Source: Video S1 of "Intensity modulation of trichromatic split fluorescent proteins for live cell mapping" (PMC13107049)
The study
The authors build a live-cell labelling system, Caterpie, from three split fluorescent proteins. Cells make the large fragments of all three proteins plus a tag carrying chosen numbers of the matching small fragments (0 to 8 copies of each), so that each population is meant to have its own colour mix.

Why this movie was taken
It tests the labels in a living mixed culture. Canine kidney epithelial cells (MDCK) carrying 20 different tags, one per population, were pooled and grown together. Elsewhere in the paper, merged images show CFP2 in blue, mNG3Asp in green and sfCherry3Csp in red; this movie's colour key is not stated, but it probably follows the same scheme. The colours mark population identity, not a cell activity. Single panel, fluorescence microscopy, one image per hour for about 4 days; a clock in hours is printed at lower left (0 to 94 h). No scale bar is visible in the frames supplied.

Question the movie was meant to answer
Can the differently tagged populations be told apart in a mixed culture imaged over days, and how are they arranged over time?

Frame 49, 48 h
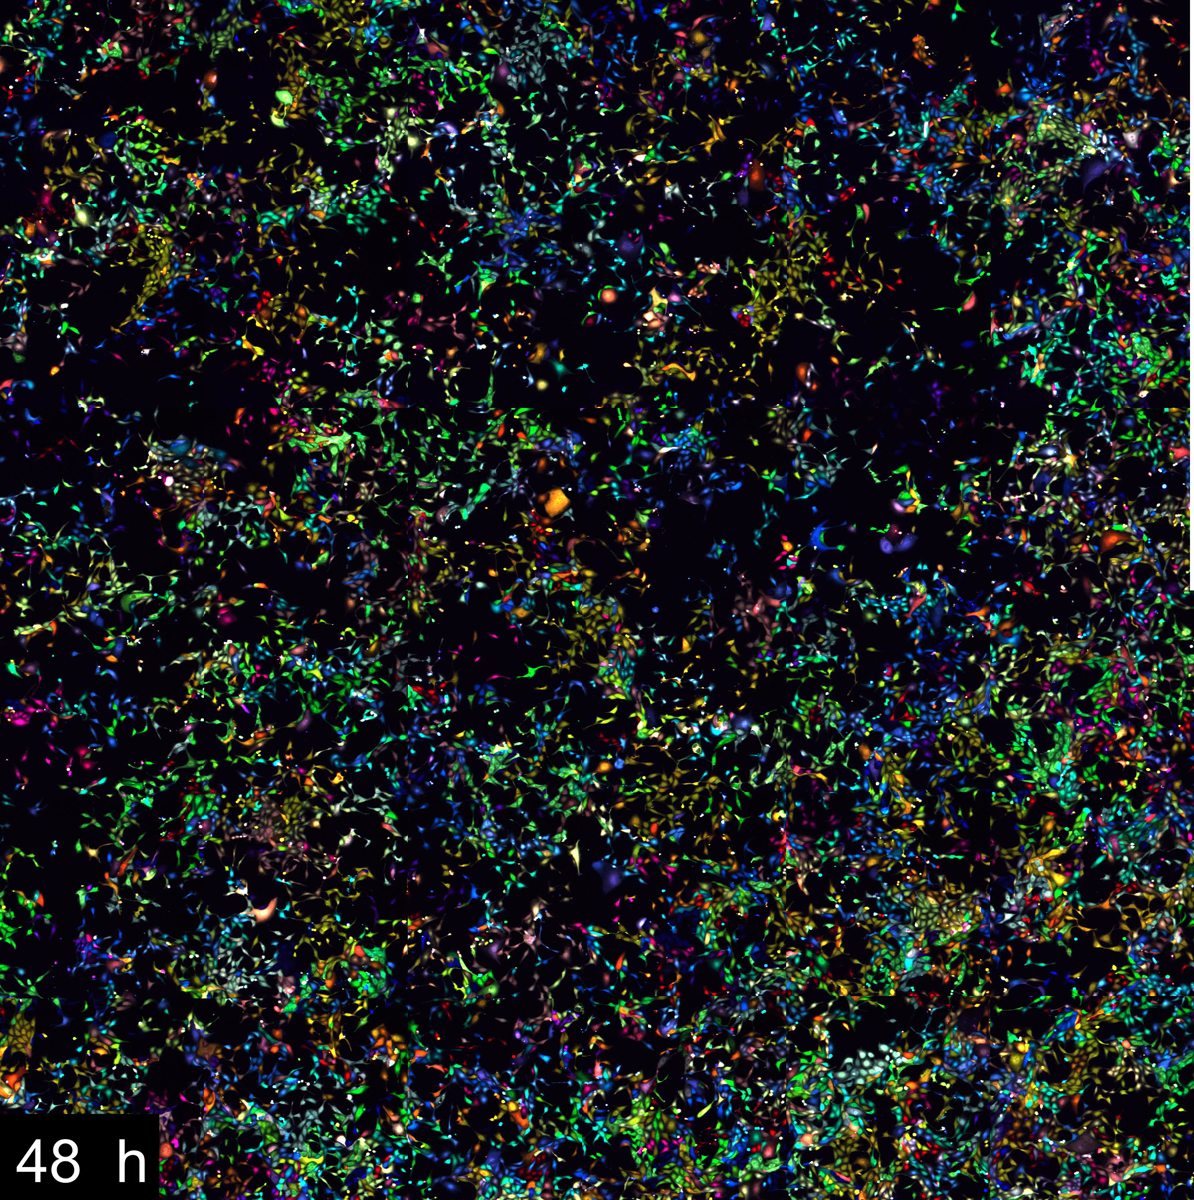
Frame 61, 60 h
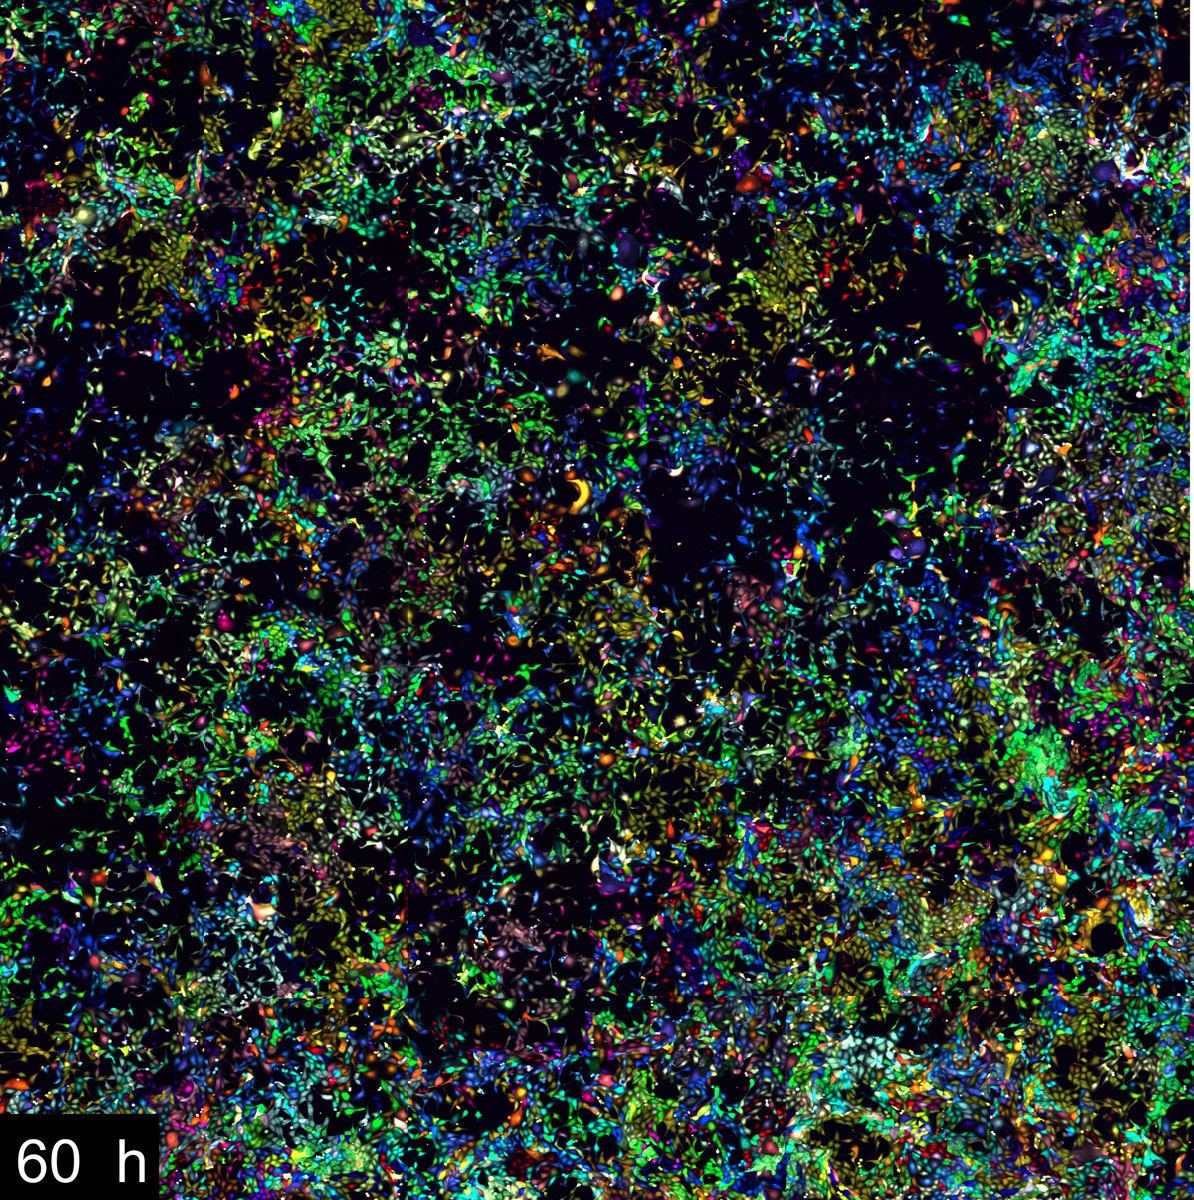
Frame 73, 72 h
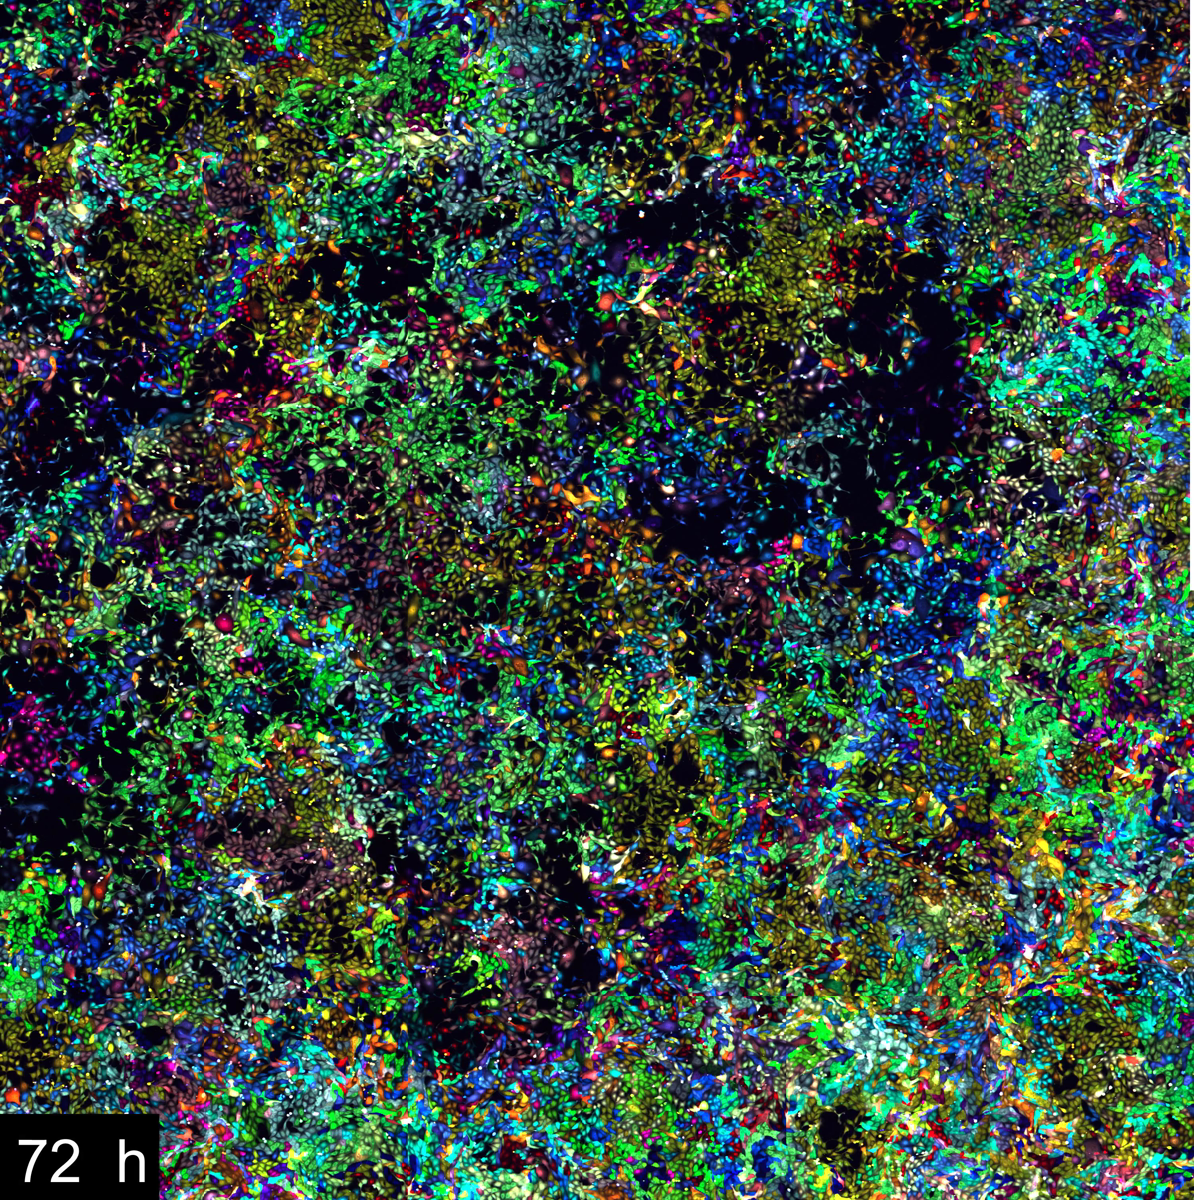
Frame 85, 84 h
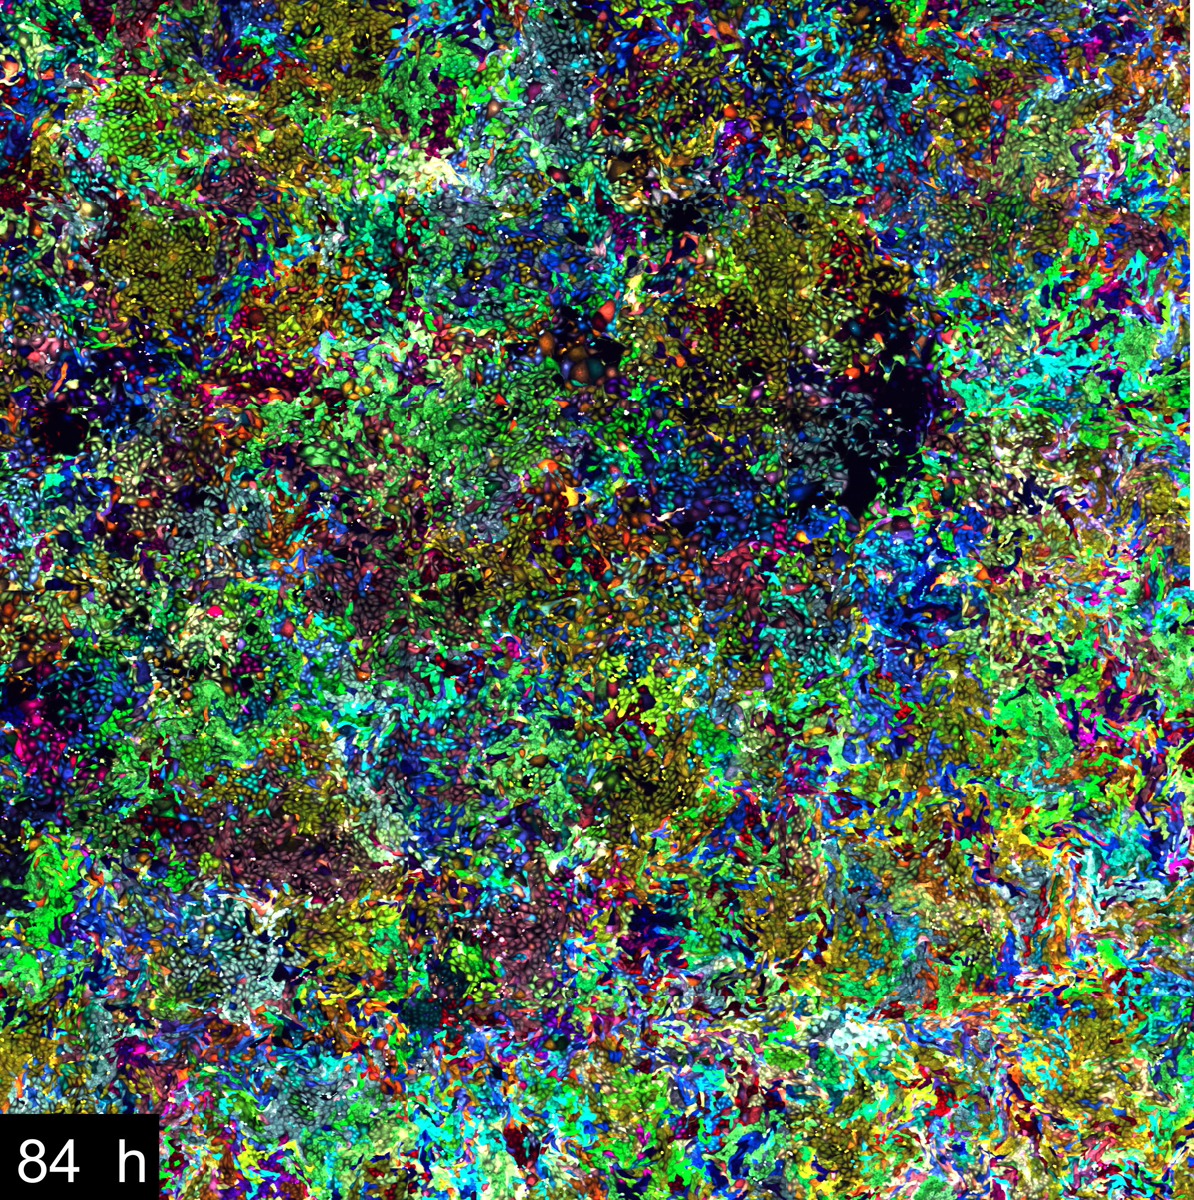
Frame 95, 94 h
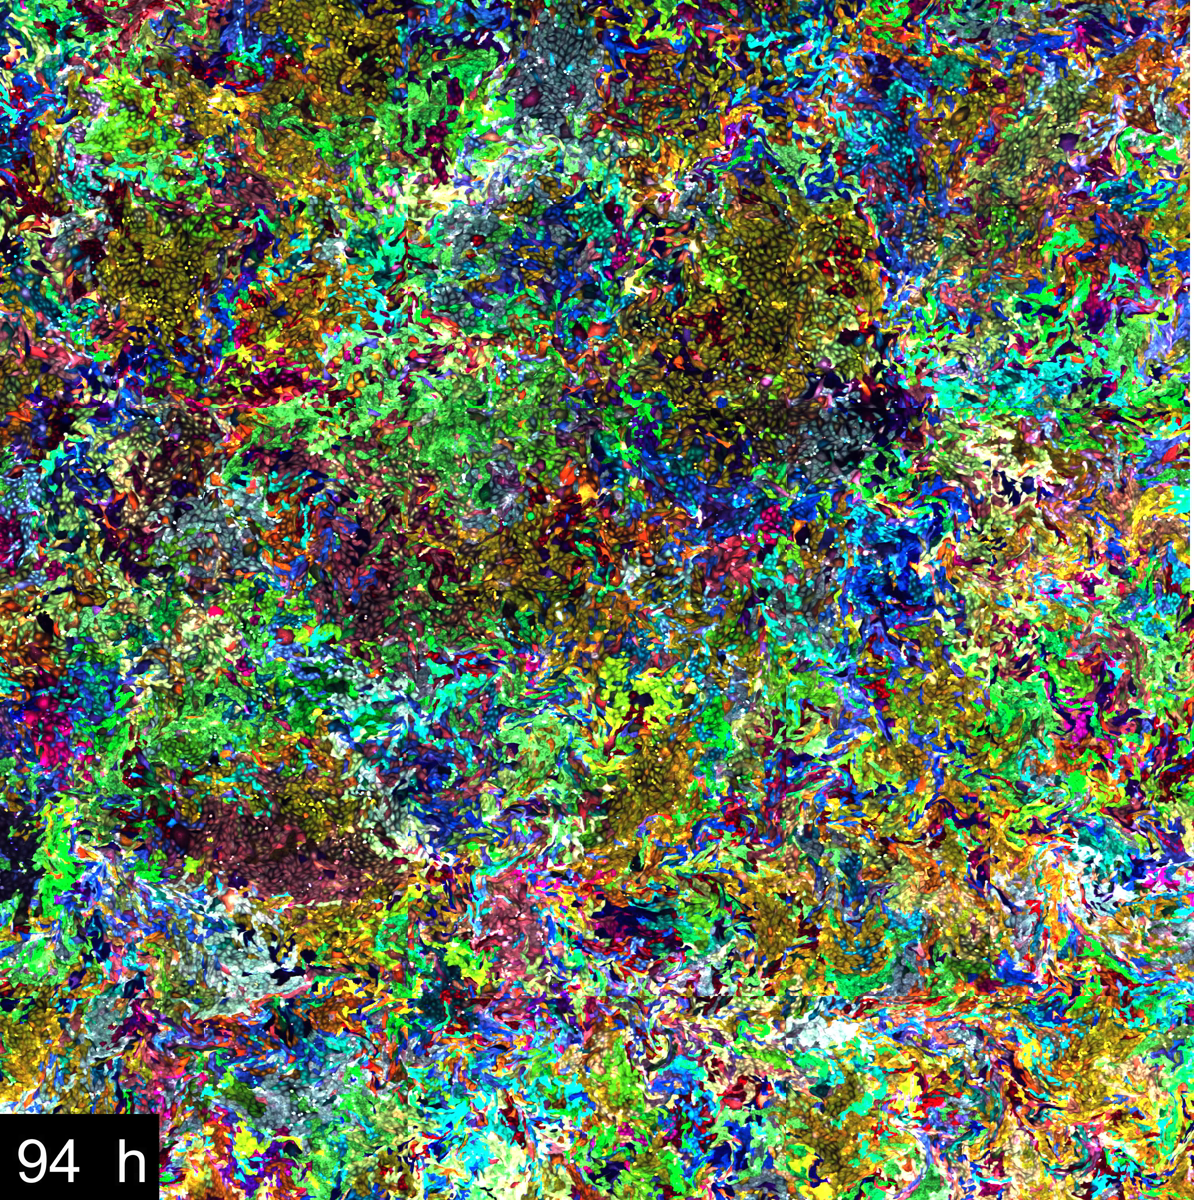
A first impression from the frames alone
Tissue texture may follow population hue at separate sites. Several separate domains of the same mixed mNG3Asp-sfCherry3Csp hue share one texture: evenly spaced, small, rounded cells filling a broad, fairly smooth domain. Many mNG3Asp-rich and mNG3Asp-CFP2 groups instead form dense clumps, branched strands or streaks. The notes mostly attribute such differences to position in the flow. A texture that recurs with the same hue in distant places suggests that tagged lines may differ in cohesion, motility or cell height. If each line came from one or a few founder cells, or if tag load affects cells, the labels would not be neutral. Counter-evidence: some CFP2-rich patches are also cobblestone-like, and domains at the right lie in a different density context.

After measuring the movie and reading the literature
Same-coloured patches look alike; line effect not shown
Patches of one mixed green-red colour do look alike at several places, but at matched positions their cells were no rounder or slower than green cells; what follows colour is mainly the light-dark pattern of the label, whose cause this movie cannot show.

Several tests the claim needs could not be run: cell shape index, cell height, nuclear fraction and a tag swap. There is one movie, in display colours, with cells about 8 pixels wide.

The likeness is there to see. Separate olive patches, a mix of green and red label, show small rounded bodies with dark borders. Of the eight largest at 84 h, five share low elongation and similar contrast; three do not, including one at lower centre.

Do these cells behave differently from green ones? At matched position, brightness and distance from the gap, mixed and green patches did not differ in anisotropy at 6 of 6 times, although a shift of 0.02 would have been detected at each. Speed did not differ at 4 of 4 times after position adjustment, though raw interior green was faster at all four, and many windows could not be tracked. Region mattered more: right/bottom was more anisotropic in 13 of 15 hue-by-time comparisons, with separate intervals in 9. Density and flow are plausible causes, but neither was isolated.

The results are not all one way. Across all colours, hue had a small anisotropy effect at 2 of 6 times, with blue the clearest case. Mixed patches had the highest same-colour neighbour excess in 7 of 8 combinations, without a significance test. So a weak line effect is not excluded.

What does follow hue is contrast: bright bodies on dark borders, or dark spots in a bright sheet. Hue predicted it beyond brightness and position at 4 of 4 times. Within 13 of 13 colour clusters, brighter windows had lower skew. I first read this as display clipping. That test came out against it: real green windows are clipped in 4% of pixels, against 10-34% in the simulation needed to match them. Uneven label in the nucleus is another candidate, since Fig. S5A shows dark nuclei in types 2, 17 and 19; but equally long tags in other types are not clearly dark. The cause stays open.

The source paper shows similar growth for the 20 lines and no clustering difference among five engineered ones, and does not discuss texture in the passages read. The nearest paper opened reports stable morphotypes among clones of uncloned MDCK; here the host was cloned before tagging.

I judge the first reader's pattern real to the eye but mainly a matter of label contrast and position, filed as an artefact with the mechanism unproven. Nothing new is established. Texture in such composites should not be read as cell behaviour without raw channels.

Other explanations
1. Lines differ in cohesion, motility or height. For: highest same-hue neighbour excess in 7 of 8 combinations; residual contrast effect 4 of 4; overall anisotropy effect 2 of 6, blue differing; blue faster in 1 of 4; MDCK clones can hold distinct morphotypes (PMC3772841). Against: mixed vs green null in shape 6 of 6 and speed 4 of 4; host single-cell cloned before tagging, no recloning described; growth spread 1.4-fold, which does not test shape. About 0.2 for some line effect, including one in height or mixing that I cannot measure.
2. Few founders dominate olive. For: olive has the least variable window brightness at 72 h (SD of log 0.17; others 0.20-0.36). Against: 3 of 8 large domains differ at 84 h; hue cannot resolve clones. About 0.25; compatible with the above.
3. Nuclear share of label set by array length. For: in Fig. S5A, by eye, nuclei are clearly dark in types 2, 17 and 19 (12, 11 and 8 copies). Against: types 7 (12), 18 (9) and 14 (8) are not clearly dark, one cell shown per type. About 0.3 as a contributor.
4. Clipping alone: came out against, about 0.1. 
5. Tile seams or uneven illumination: seams visible, texture crosses them; not measured, about 0.05.

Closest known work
Nearest, opened: PMC3772841. Ten clones from uncloned MDCK fall into morphotypes stable for at least 25 passages. Same: line can set monolayer texture. Differs: separate cultures, not tagged populations from a single-cell-cloned host. 
PMC13107049 (source, opened): growth similar across 20 tags; clustering compared for five engineered lines; no texture by hue.
PMC9437005 (opened): passive nuclear entry becomes harder with protein size, 40-60 kDa often cited; relevant only to rival 3.
Abstract only: PMC4802074 (tandem FP11 tags), PMC3985654 and PMC5777795 (RGB marking of clones).
Left as new: nothing established; only an untested link between tag and label contrast.

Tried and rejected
Watershed cell segmentation merged cells in dense areas, so no cell shape index. Autocorrelation gave no clear second peak, so spacing is untested. Whole-pixel speeds were replaced by sub-pixel ones; one run failed on a script error. My earlier statements that hue has no anisotropy effect above null, and that clipping explains the look, are withdrawn: the first fails at 2 of 6 times, the second failed on the clipped fraction. Pure-window selection under-samples finely mixed streaks; all-pixel components only partly cover this. Windows overlap, so inference used domain shuffles or block bootstraps. Frame 49 was checked only by eye and; window measures start at 60 h.

